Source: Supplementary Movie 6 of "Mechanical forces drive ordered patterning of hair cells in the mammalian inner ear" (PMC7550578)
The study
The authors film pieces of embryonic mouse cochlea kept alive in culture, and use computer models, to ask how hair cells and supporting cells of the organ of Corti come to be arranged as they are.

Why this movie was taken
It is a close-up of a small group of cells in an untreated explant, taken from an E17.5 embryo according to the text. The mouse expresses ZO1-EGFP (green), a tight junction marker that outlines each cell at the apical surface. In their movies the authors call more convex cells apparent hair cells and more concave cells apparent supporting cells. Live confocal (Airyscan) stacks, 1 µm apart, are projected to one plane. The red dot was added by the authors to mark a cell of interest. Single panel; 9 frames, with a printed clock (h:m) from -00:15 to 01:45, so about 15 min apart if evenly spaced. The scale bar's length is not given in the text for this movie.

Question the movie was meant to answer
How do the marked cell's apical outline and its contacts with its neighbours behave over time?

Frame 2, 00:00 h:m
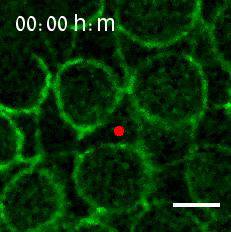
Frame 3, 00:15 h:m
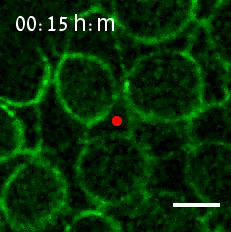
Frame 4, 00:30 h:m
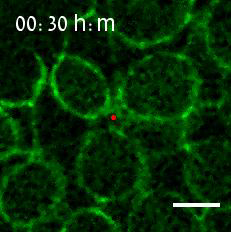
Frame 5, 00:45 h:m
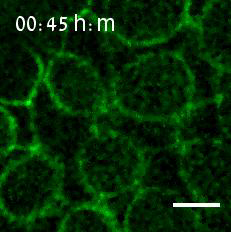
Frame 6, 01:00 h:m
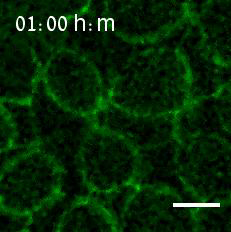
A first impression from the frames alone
Hair cell rows slide past each other as the supporting cell closes, leaving the lower hair cell centred between the upper two. Seen: at 00:00 the lower hair cell lies much nearer, along the row direction, to the upper left hair cell than to the upper right one. By my rough reading of the centres, the two offsets are about 1 to 2. They become roughly equal by 00:45 to 01:00 and stay near that to 01:45. Most of the change falls between 00:15 and 00:45, when the apex collapses. It is relative motion, so whole-field drift cannot explain it, and the lower left hair cell appears to move with the lower hair cell. Inference: losing one supporting cell apex may let rows slip into a staggered, more regular packing, or shear between rows may squeeze the cell out. The notes describe the gap closing but not this sideways slide. One event cannot give cause and order.

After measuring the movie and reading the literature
Hair cell recentres by narrowing and local slip
In the one usable event, as a supporting cell's surface closes in a mouse cochlea explant, the hair cell below becomes nearly centred between the two above, through a sideways slip of about 1 µm between neighbouring rows, partly reversed later, together with a tilt of the upper pair and a narrowing of that hair cell.

This is one delamination and one hair cell triad, with no other event to test and no image stack. Cause, order and true depth cannot be settled.

The observation holds. As the marked supporting cell's apex closes, the hair cell below moves from 0.28 to 0.48 of the distance between the upper two in 45 min, then relaxes to 0.43. A second tracker agrees from 5 of 5 starts. In undisturbed E17.5 tissue (Movie 2), 0 of 26 triads changed as much in an hour; the maximum was 0.117. In Movie 5, 0 of 5 reliable triads did so in 45 min.

The reading as rows sliding is partly supported. For it: by 00:45, 3 of 3 lower-row cells have moved right relative to the upper pair, by 9.9 px on average, about 1 µm, and a fit to these five cells shows clear slip (0.099±0.017). Against a simple slide of rows: the slip partly reverses, one lower-row cell is nearly back by 01:45, and the one cell measured above the pair moves in the same direction as those below, so a fit to all seven cells shows no continuous shear (0.029±0.023). That negative result depends on two cropped cells.

The centring also has other parts. The upper-pair line turns by about 5 degrees; along the lower row the cell reaches only 0.38. The lower cell narrows from 76 to 54 px and loses 37% of fitted area by 01:15, with its right edge fixed relative to the pair. Two-sided narrowing with translation would look the same. Of the three bordering hair cells, one shrinks lastingly, one transiently, and one hardly changes. In Movie 2, 0 of 29 hair cells lost more than about 10% in an hour. Tilt remains possible, since the stacks are maximum projections of a usually tilted surface.

The source paper shows the event in Fig. S3d as a delamination, and in the passages read says nothing of the neighbours' offset. Its thesis already joins shear, delamination and ordering, and its ablation figure shows hair cells next to a wound shrinking by up to about a quarter. The source is the nearest paper I opened; searches found no closer report.

I conclude that the displacement is real and unusually fast, a mixture of local slip, tilt and narrowing, and a new case of a known kind. What is seen is coincidence in time. That closure pulls the hair cells, or that shear expels the supporting cell, is untested. More delaminations with original stacks would decide.

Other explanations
1. Row shear of the kind in the paper, coincident with or driving the closure (30%). For: two-row contrast of 9.9 px in 3 of 3 lower cells and the five-cell fit; shear reported at E15.5. Against: partial return by 01:45, lower right nearly back (1.6 px), and T moves the wrong way for one continuous gradient.
2. Tilt, focus or projection as main cause (15%). For: authors state the surface is usually tilted, 1 µm planes, maximum projection; signal dims in frames 5-7; cells move unequally in y. Against: upper right area is steady. Not excluded without the stack.
3. Whole-field drift: rejected, relative positions change.
4. Fitting noise: rejected for the triad; two fitting schemes agree and 5 of 5 restarts agree.
5. Ordinary fluctuation: unlikely; after removing the tracker's settling frames, Movie 2 gives median 0.022 per hour, 99th percentile 0.086, maximum 0.117 in 26 triads. That is one explant and may be a more mature region.

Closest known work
PMC7550578 (source; opened, passages and figures): same event shown as delamination, tissue shear, rising order, and modest hair cell shrinkage after ablation. Left as new: a measured neighbour offset and hair cell area at this one natural delamination.
Search abstracts only, not opened: PMC9773838 (nectin-3 mutant mosaic; same tissue, no live row offset); PMC11500814 (vertex model of neighbour exchange; generic). They are leads, not tests.
Seven searches returned no closer report in open PMC titles and abstracts.

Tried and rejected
My first claim that the rows do not slide was too strong: the two-row contrast and five-cell fit go against it, and it has been narrowed. The first Movie 2 control included frames in which 18 of 29 fits jumped by more than 15%; frames 1-4 were dropped and the control redone, replacing the earlier 99th percentile 0.15 and maximum 0.27.
First lower-left fits locked on a double contour and were redone, and its areas remain noisy (2600-3412 px2). Fitted area of the cropped cell B falls from 3929 to 2367 px2 and of lower right by 12% before rising; not interpreted. Movie 5 triad e/b/c discarded because cell c leaves the field. Movie 4 unsuited. Movie 12 not measured: laser opening and several cells disturbed. Not run: supporting cell area against time, so no lead or lag is claimed.

